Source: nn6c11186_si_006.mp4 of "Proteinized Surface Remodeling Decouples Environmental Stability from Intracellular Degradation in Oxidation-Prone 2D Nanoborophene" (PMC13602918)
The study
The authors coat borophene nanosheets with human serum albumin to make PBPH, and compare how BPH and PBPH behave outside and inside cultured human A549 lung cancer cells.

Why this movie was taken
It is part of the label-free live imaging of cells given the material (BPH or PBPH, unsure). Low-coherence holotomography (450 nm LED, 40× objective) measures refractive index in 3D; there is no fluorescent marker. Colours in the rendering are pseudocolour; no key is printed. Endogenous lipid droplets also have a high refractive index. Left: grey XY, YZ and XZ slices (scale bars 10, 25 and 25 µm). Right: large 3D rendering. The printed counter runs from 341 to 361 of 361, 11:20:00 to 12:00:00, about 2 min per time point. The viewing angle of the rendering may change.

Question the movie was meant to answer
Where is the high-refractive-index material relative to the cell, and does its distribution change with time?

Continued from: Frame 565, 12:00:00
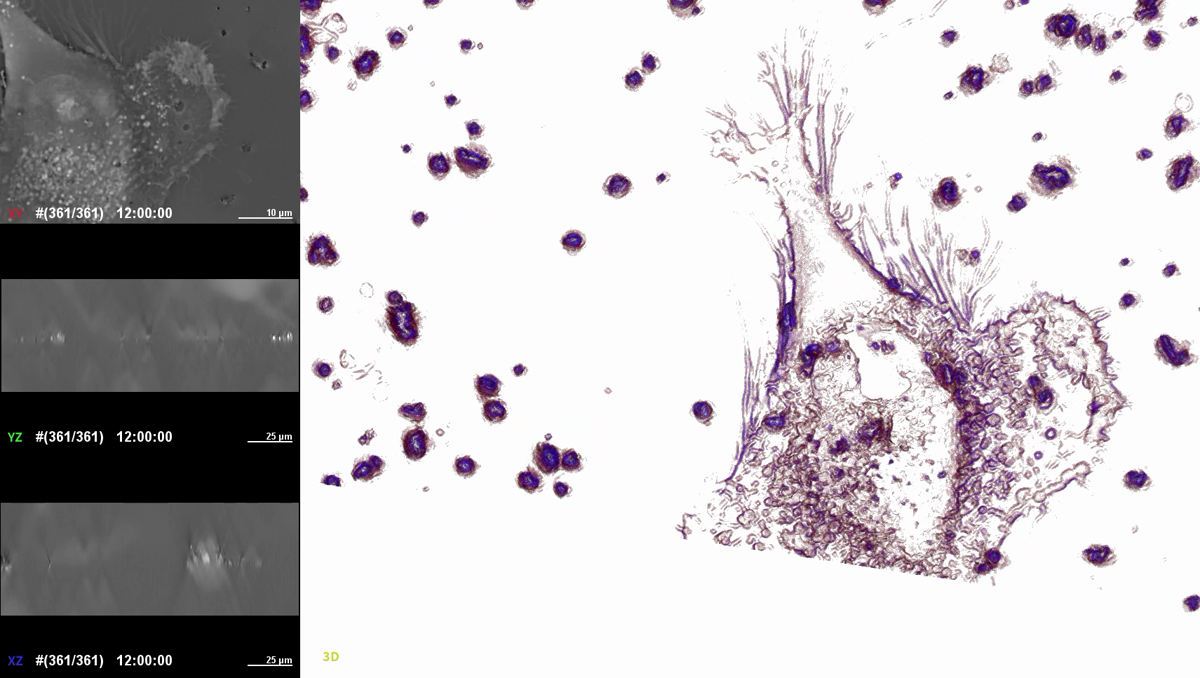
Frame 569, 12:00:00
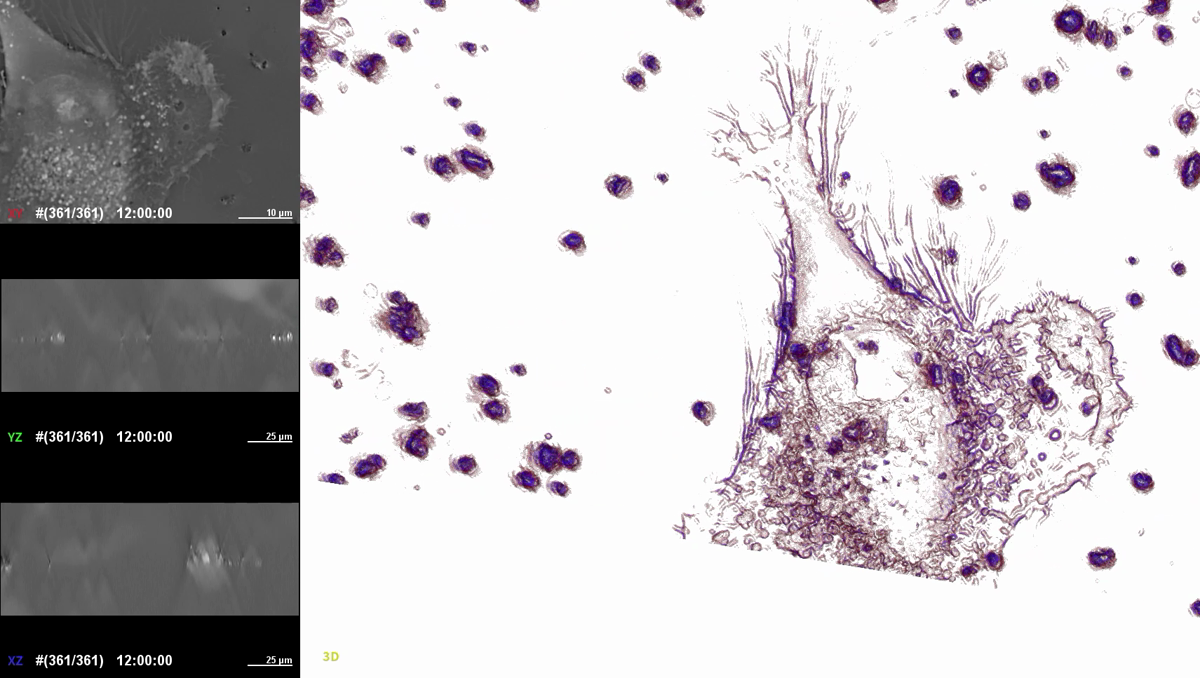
The cell and the borophene-like material do not change, because the clock and slices stay frozen, but a slight turn sorts dense bodies by depth. The thickenings on both flanks and the close pair in the lamella hold their places relative to the cell's edges, as expected near its adhesion level. One small body sweeps from clear ground toward the arm, and another slides across the concave-flank fibres while their bases stay put. Both are therefore probably suspended well off that level, not caught on the fibres.

Several bodies around and over the probable nucleus shift the same way but less, and one dense patch at its edge separates into two. They probably lie at intermediate heights, which argues against their being trapped beneath the cell. They could be inside its thick centre, as engulfed borophene, lipid droplets or nucleoli, or on its upper surface, so uptake remains unproven.

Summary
This A549 cell spreads with actin-driven membrane while holding a polarised shape through adhesions. Most dense bodies, probably borophene aggregates, lie outside it near adhesion level. From 11:20 to 11:28 the flank beyond its concave edge lifts into folds, probably Arp2/3-driven ruffles. These merge by 11:34 into a ring-like fold that meets external bodies and contains round, clear holes; one persists as a rimmed vesicle about 2 µm wide, probably a macropinosome. Two of the bodies are then carried inward under or behind the margin. Protrusion meanwhile shifts along the edge: a compact lamella (11:42–11:44), a broad crescent (11:50), a smooth cap (11:56), and a jagged, folded edge at 12:00, where a briefly retracted margin protrudes again. The arm persists while its tip processes turn over.

The clock then stops, and only the view rotates. Edge-on views support a domed cell beside mostly settled aggregates, with a few bodies probably suspended. Several apparent contacts proved to be alignment.

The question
The movie answers this partly. Most high-index material, as rendered, lies outside the cell, as the 11:20, 11:58 and final face-on views show. In the XY slice these aggregates read dark while granules inside the cell read bright, so the cell's bright granules are probably mostly lipid droplets or organelles rather than this material. Most external aggregates keep their arrangement, though a few bodies drift past the arm and flanks. The clearest change is local: two bodies free at 11:28 meet the ruffle by 11:32–11:36, lie within the outline by 11:44, and continue inward. The one best followed moves about 10 µm between 11:36 and 12:00, while the margin there ends only about 2–3 µm farther out. The cell therefore transports attached or captured material, but axial blur prevents separating inside from surface-bound, so uptake is probable at most. The last 40 minutes cannot show earlier entry, or whether the coating matters.

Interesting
1. Protrusion travels along one flank, with folding, spreading and retraction over about 40 minutes. This could be a lateral actin wave or repeated adhesion failure. I am fairly sure of the movement, but not its cause. Lifeact and paxillin imaging, with Arp2/3 inhibition and material-free controls, would test this.

2. Two bodies met by the ruffle move inward at roughly 0.4–0.5 µm/min on average, within the range of lamellar retrograde flow in other cells (0.05–2.5 µm/min, PMC2535565). Beads bound to the outside of a lamellipodium also ride actin flow (PMC5299216), so inward transport alone does not prove uptake. I am fairly sure of the movement, but not of which side of the membrane they are on. A membrane dye, labelled borophene and confocal or electron microscopy would distinguish these.

3. Clear-lumened, rimmed vesicles arise within the ruffle from 11:34, and one ends up at one of the carried bodies. Circular ruffles can close into macropinosomes (PMC4179697), and a companion coated-borophene cell shows similar clear vacuoles. Confidence that they are macropinosomes is moderate, and that one holds borophene is low. Fluorescent dextran, with EIPA to block macropinocytosis, would test this; BODIPY and LAMP1 would identify the separate bright granules behind the ruffles.

